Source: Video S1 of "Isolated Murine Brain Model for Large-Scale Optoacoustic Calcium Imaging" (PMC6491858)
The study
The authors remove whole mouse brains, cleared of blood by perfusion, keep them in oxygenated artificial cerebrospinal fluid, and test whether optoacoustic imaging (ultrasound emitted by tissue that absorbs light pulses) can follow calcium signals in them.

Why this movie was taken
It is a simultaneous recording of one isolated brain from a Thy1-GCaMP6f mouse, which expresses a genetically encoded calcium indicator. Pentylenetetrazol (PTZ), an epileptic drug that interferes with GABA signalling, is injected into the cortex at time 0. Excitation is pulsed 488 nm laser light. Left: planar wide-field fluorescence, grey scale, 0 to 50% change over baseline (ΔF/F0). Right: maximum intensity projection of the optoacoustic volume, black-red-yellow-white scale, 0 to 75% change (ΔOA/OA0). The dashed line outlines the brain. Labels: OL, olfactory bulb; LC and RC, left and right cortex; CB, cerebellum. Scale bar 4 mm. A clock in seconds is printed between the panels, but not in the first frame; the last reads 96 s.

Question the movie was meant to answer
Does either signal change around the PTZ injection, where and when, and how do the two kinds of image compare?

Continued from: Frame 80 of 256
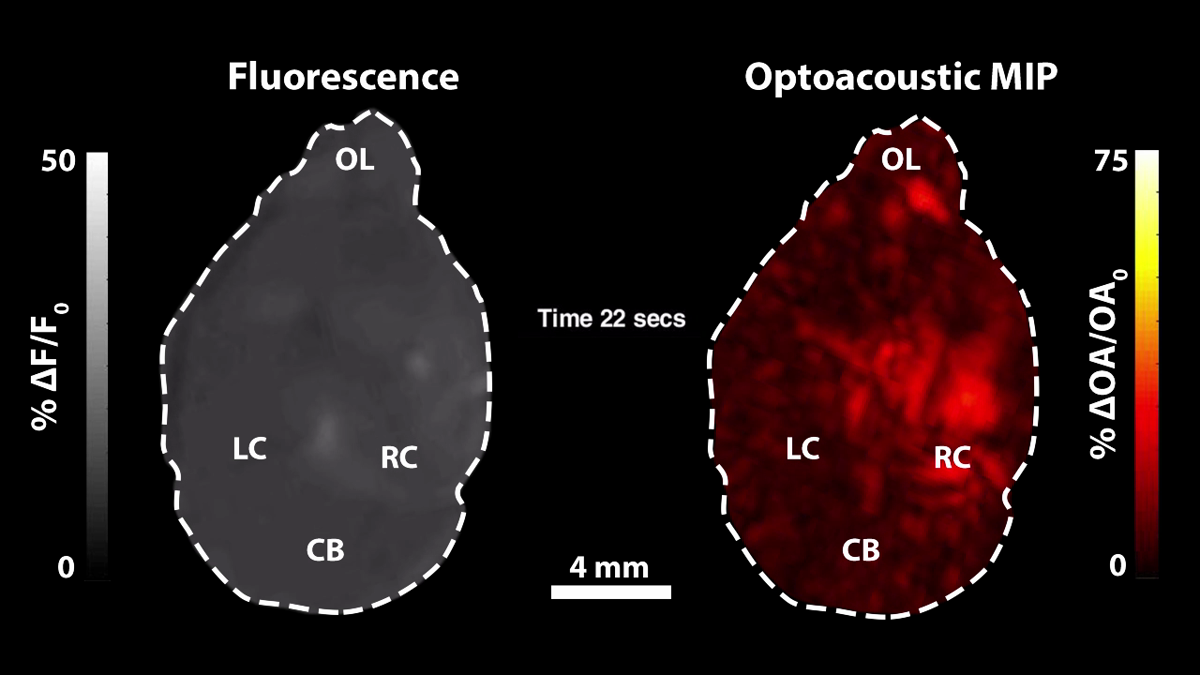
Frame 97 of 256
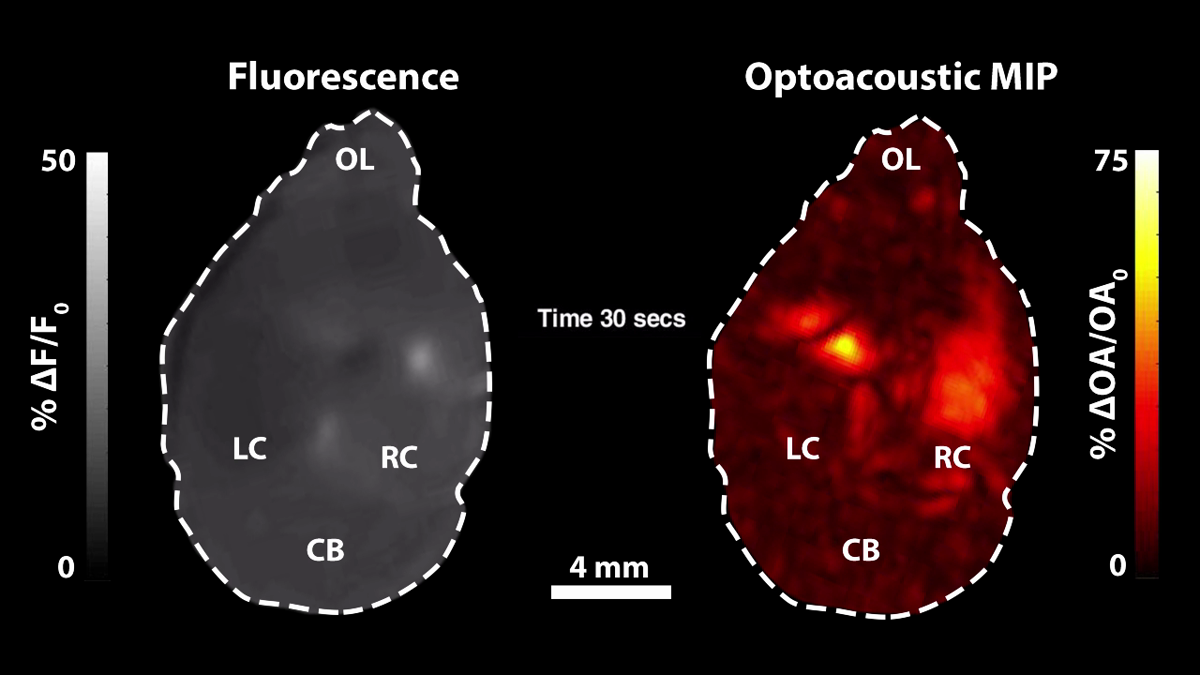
PTZ-affected neurons in the right cortex now look more convincingly active, because both methods rise there while the olfactory signal falls. The optoacoustic patch strengthens to about 40–45% by 24 s, then fluctuates as it broadens forward over the injection site. There the fluorescent spot brightens steadily to roughly 25–30%, as though calcium were accumulating in disinhibited pyramidal cells. The patch's optoacoustic peak still lies about 1 mm behind the spot, and needle damage could also load cells with calcium.

The left hemisphere changes in both methods. The fluorescent pair advances from anterior left cortex to the midline at about 0.25 mm/s, its bright part about 3 points above the surroundings and still led by the dimmer one. From 28 s an optoacoustic focus also forms in anterior left cortex, moves toward the posterior midline at about 0.5 mm/s and reaches 55–60% by 30 s, when a weaker second focus appears over 1 mm behind it. Seizure discharges in slices travel at about 1 mm/s or less [PMC8797236], so neuronal spread is possible. However, the optoacoustic foci lie more than 1 mm from the fluorescent patch, and dimming leads it, so moving tissue or fluid is at least as likely.

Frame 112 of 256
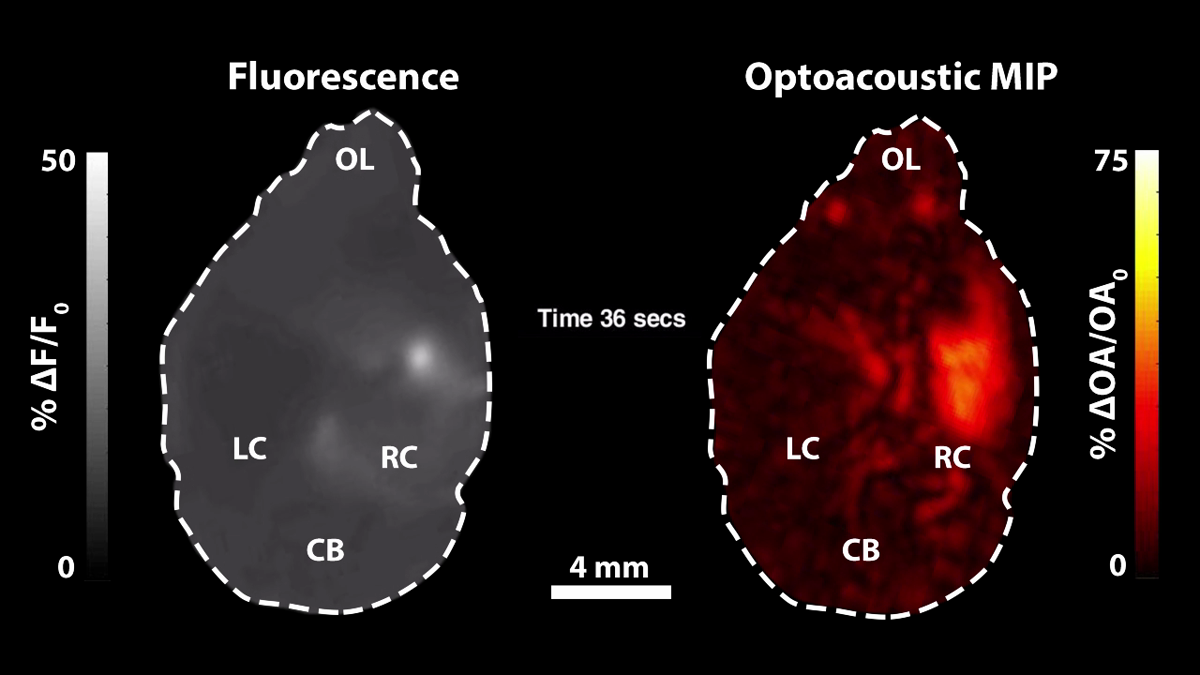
The right cortex around the injection site now carries the most persistent activity in the brain, as expected if PTZ keeps local pyramidal cells disinhibited. The fluorescent spot climbs steadily to roughly 35–40%, with a faint halo reaching laterally. The optoacoustic patch holds near 35–40%, then steps up at 35 s to about 45%, with a maximum now level with the spot as well as one behind it. This reduces the mismatch between the methods. The left margin of the brain begins to brighten back within the next second, so movement may contribute to the step, and calcium-loaded damaged cells could contribute at the spot.

The left-hemisphere event is brief and mobile in both methods. The paired optoacoustic foci move at about 0.5 mm/s, peak near 70% at 31 s, and break up on reaching the midline at 33–35 s. The faint bright patch in fluorescence continues across the midline and merges with the halo around the injection site by about 35 s. Spreading depolarisation, at 2–9 mm/min [PMC5602748], would be slower; an ictal wave could move this fast. However, travel toward the injected side, with dimming in front, suits a moving absorber, fluid or tissue shift better than callosal recruitment.

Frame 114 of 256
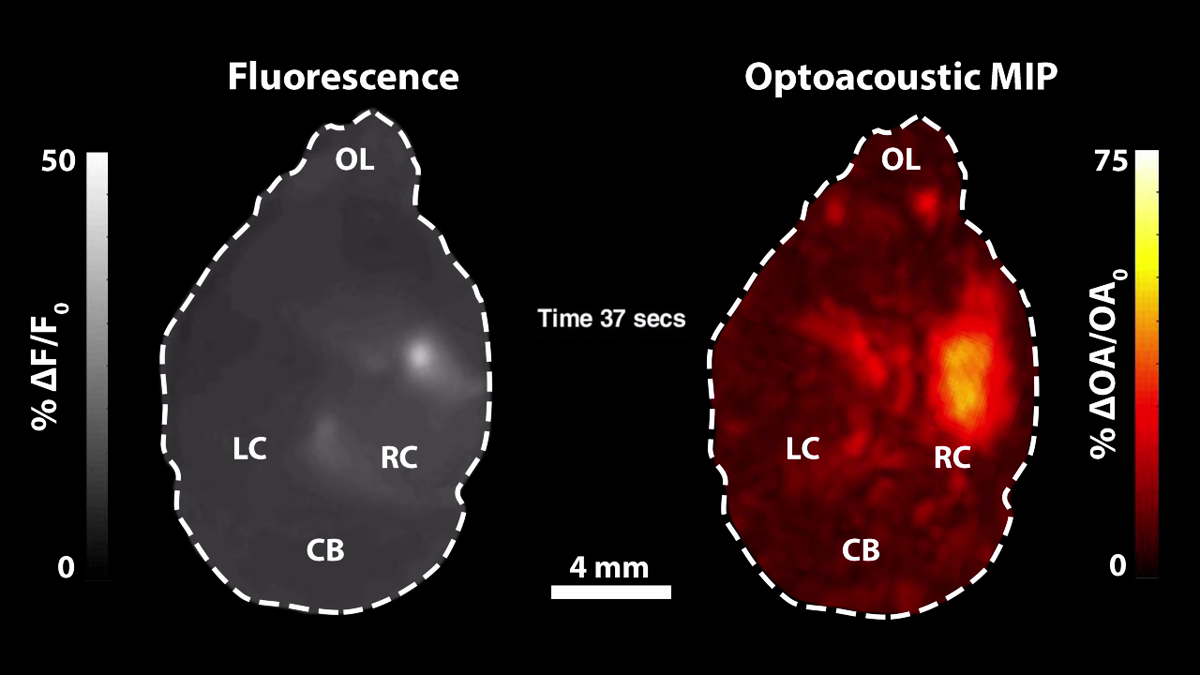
PTZ-treated neurons in the right cortex hold their activity within the same territory, without a convincing sign of new recruitment. Over about a second the optoacoustic patch climbs from roughly 40–45% to 45–50%, its two maxima close into one core nearly 3 mm long, and its outer edge barely moves. Disinhibited pyramidal cells that discharge more synchronously could fill the gap this way. However, the background across the brain rises by about half over the same frames. The core was also nearly as bright just before 36 s, when the background was equally high, so most of the gain is probably shared measurement fluctuation.

The fluorescent spot over the front of this core does not jump with it: it flickers around 35–40% on its slow climb, with its lateral tail little changed. Superficial cells therefore appear to keep accumulating calcium at their own pace.

A weak oblique optoacoustic band remains in anterior left cortex, where the earlier moving foci passed; without matching fluorescence in place, it does not demonstrate lasting spread.

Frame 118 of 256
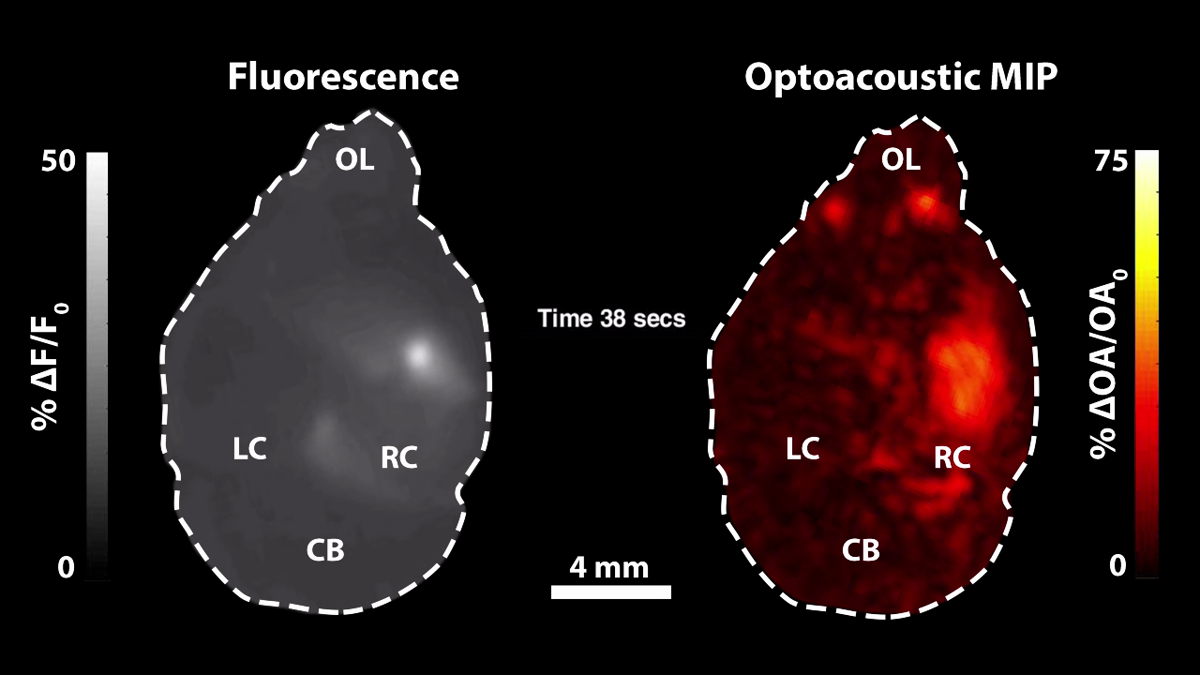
The neurons around the injection site appear to hold a raised calcium load. The optoacoustic core falls within about 1.5 s from 45–50% to roughly 40%, with a brief rebound on the way. The background dips, recovers and dips again with it, almost frame by frame, so most of the change is probably shared measurement fluctuation. The patch keeps its place and outline, as expected of a fixed, disinhibited population, or of lasting local swelling.

At the site, the fluorescent spot instead brightens to about 40%, and its halo strengthens medially and laterally. Surface pyramidal cells may be taking up calcium faster than they clear it; injured cells could do the same.

The left oblique band largely fades, removing that hint of spread. A stripe in posterior right cortex persists near the outer tail of the fluorescent wedge, but the olfactory foci also strengthen, so I would not yet call it new firing.

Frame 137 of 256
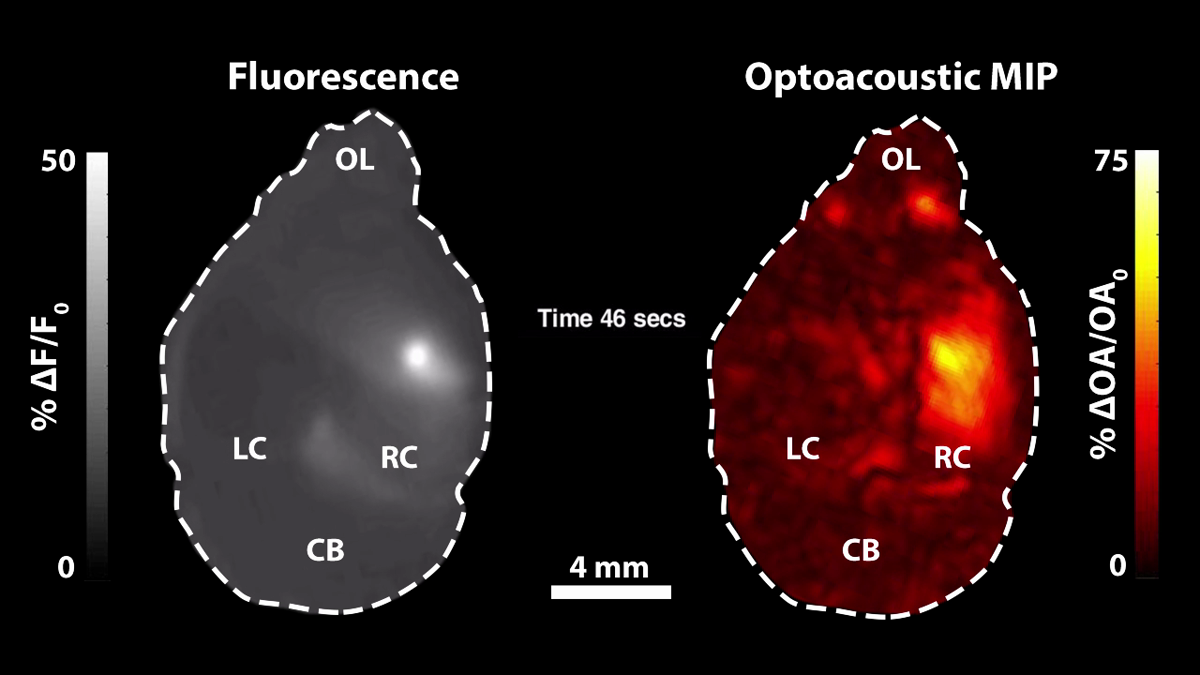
Pyramidal cells at the injection site are probably gaining more calcium as PTZ keeps them disinhibited, and the two methods now agree better on where. The fluorescent spot climbs slowly to the top of its 50% scale, which it reaches from about 45 s, so any further rise at its centre is hidden. Its halo thickens laterally and backward. The optoacoustic core holds near 40–50% until about 45 s, then reaches 55–60% at 46 s. Its maximum settles at the front, little more than half a millimetre medial to the spot, so a separate deeper source behind it is less needed.

The olfactory foci do not rise with it, which makes a shared drift a poor explanation, although the background lifts slightly. A more synchronous discharge could add calcium this quickly, but so could a fluctuation like the one at 37 s; persistence would help decide.

The territory's edges barely move, and the posterior stripe weakens, so recruitment appears to remain local. Injured, calcium-loaded cells could still feed the spot.

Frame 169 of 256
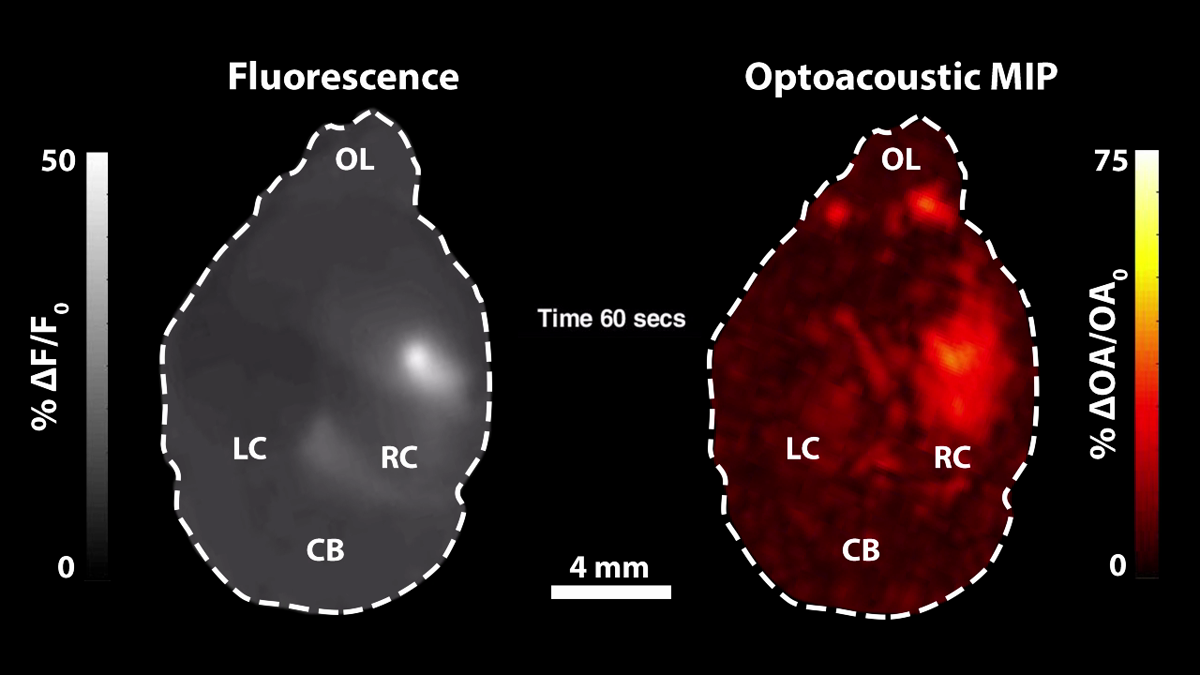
The pyramidal cells around the injection site appear to pass their peak without returning to baseline. The optoacoustic surge at 46 s did not persist: the core drops to about 50% by 48 s, holds near there with fluctuations until 51 s, then declines unevenly to roughly 40%, so much of that surge was probably fluctuation on a lasting signal. The background dims slightly, but the olfactory foci hold, so shared drift is not the whole explanation. Weakening discharge or calcium extrusion could lower the signal, as could draining fluid.

Superficial cells peak later. The fluorescent spot stays at the top of its scale until about 55 s, so its true maximum is hidden, and then dims to about 46%. Its tail, which is not clipped, brightens and widens laterally and backward until about 55 s and then holds. PTZ may be reaching neighbouring cells, or local excitation recruiting them; light scattered from the spot alone would not explain growth on one side. Injured cells could still sustain the centre.

The left oblique band strengthens again from about 51–53 s without matching fluorescence. Its recurrence in place suggests a fixed structure or artefact more than seizure spread.

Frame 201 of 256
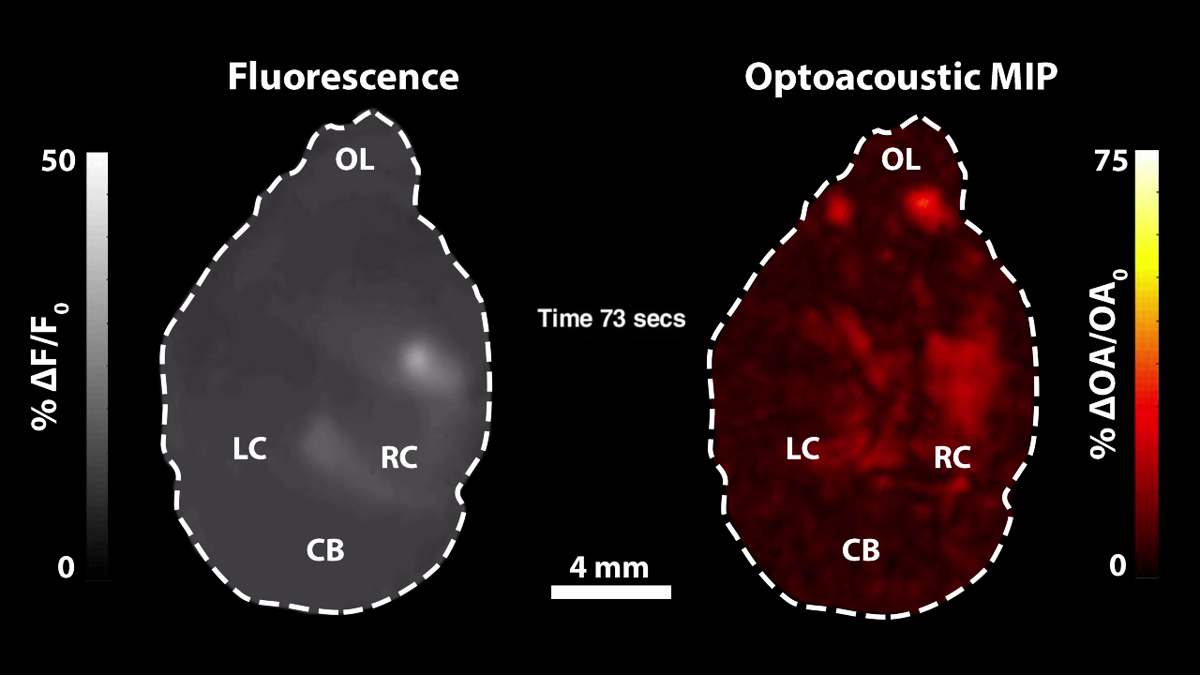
The pyramidal cells around the injection site are now losing their raised calcium, and fluorescence shows it most cleanly. The spot sinks steadily from about 46% to 30%, and its lateral tail retreats. Superficial cells therefore followed the optoacoustic decline with a delay. The rest of the brain keeps its level, and the posterior midline wedge loses only about one point, so global bleaching or dimmer excitation is unlikely. GCaMP6f releases calcium within about a second, so this slow fall probably tracks waning discharge as PTZ dilutes, cells tire or calcium is pumped out. Such recovery fits living cells better than irreversibly injured ones, although leakage of indicator from damaged cells could also dim the spot.

The optoacoustic core fluctuates back to about 45% at 66 s and sinks to about 33%, then loses a quarter of its strength in a single frame at 70 s, reaching roughly 25% by 73 s. The left oblique band and the tissue at the midline drop in that same frame, and the olfactory foci dip slightly, while fluorescence does not step. That fall is therefore partly shared rather than neurons stopping locally. The left band also vanishes for a single frame at 62 s and returns in the next.

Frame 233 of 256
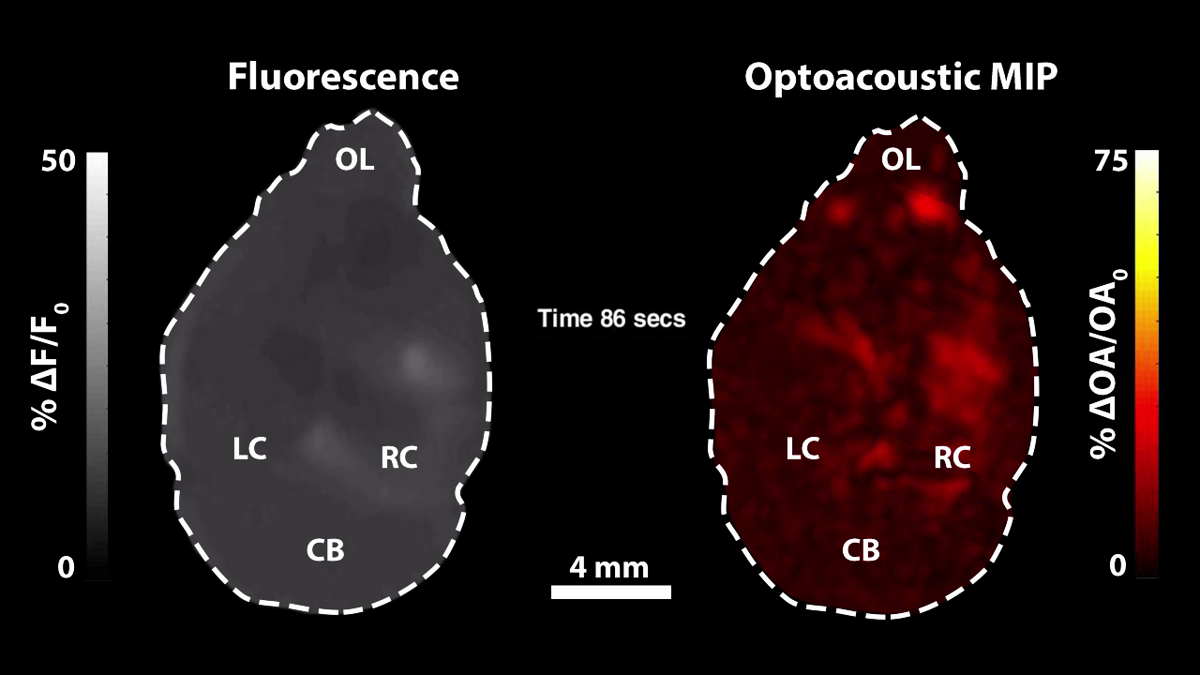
The superficial pyramidal cells at the injection site continue to lose calcium, bringing them closer to baseline. The fluorescent spot falls from about 30% to 20% by 82 s, with a one-frame dip below that, then roughly levels off, and its lateral tail nearly disappears. PTZ washing out of the outer cortex, restored GABA inhibition or tiring cells could each reduce firing this gradually. The posterior midline wedge loses over a third of its excess too. The left cortex and cerebellum hold their level, however, so bleaching or weaker excitation is a poor explanation and most of the fall is local.

The optoacoustic patch, by contrast, has largely stopped falling: it fluctuates around 20–25% and changes outline from moment to moment. Deeper cells could be recovering more slowly, but the main olfactory focus, at about 30%, is now stronger than the patch, and the left oblique band persists at similar strength. Much of what remains may therefore be swelling, displacement or an artefact floor rather than continued firing. No new region is recruited.

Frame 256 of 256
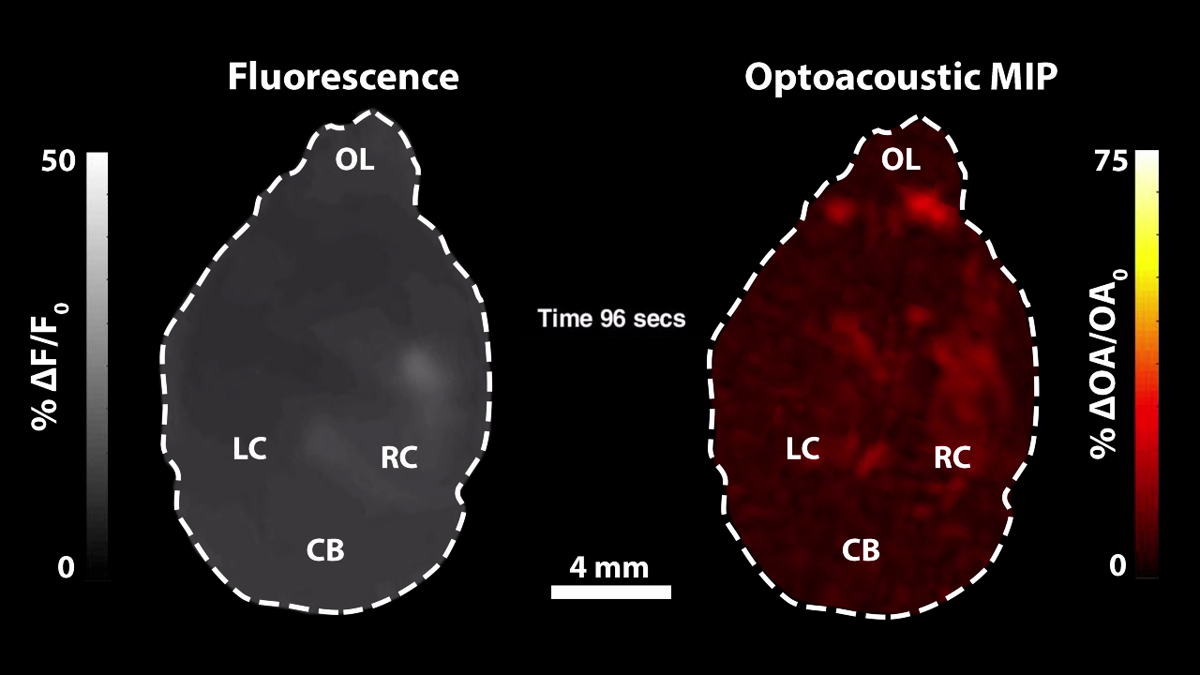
The pyramidal cells around the injection site have not settled smoothly to baseline: they take on calcium once more before losing most of it again. Between about 88 and 90 s fluorescence rises by roughly 4 percentage points, most strongly in cortex just over a millimetre behind the spot. The glow stays raised until about 93 s, and the spot is back near 20% by 96 s. Cells still partly disinhibited by PTZ could produce such a late burst. Indicator leaking from dead cells would not readily reverse this way, although small tissue movements could.

The optoacoustic patch overlies that cortex but shows no clear counterpart: at 90 s it reaches only the 20–25% it has reached repeatedly since 80 s. At 94 s it flares for one frame together with the left band and midline tissue, as fluorescence fades, so that flare is shared fluctuation rather than firing.

Overall, both methods support a slow, local PTZ response in the right cortex. Fluorescence tracks it more cleanly; the optoacoustic foci elsewhere, including the lasting olfactory ones, remain unproven as neuronal activity.

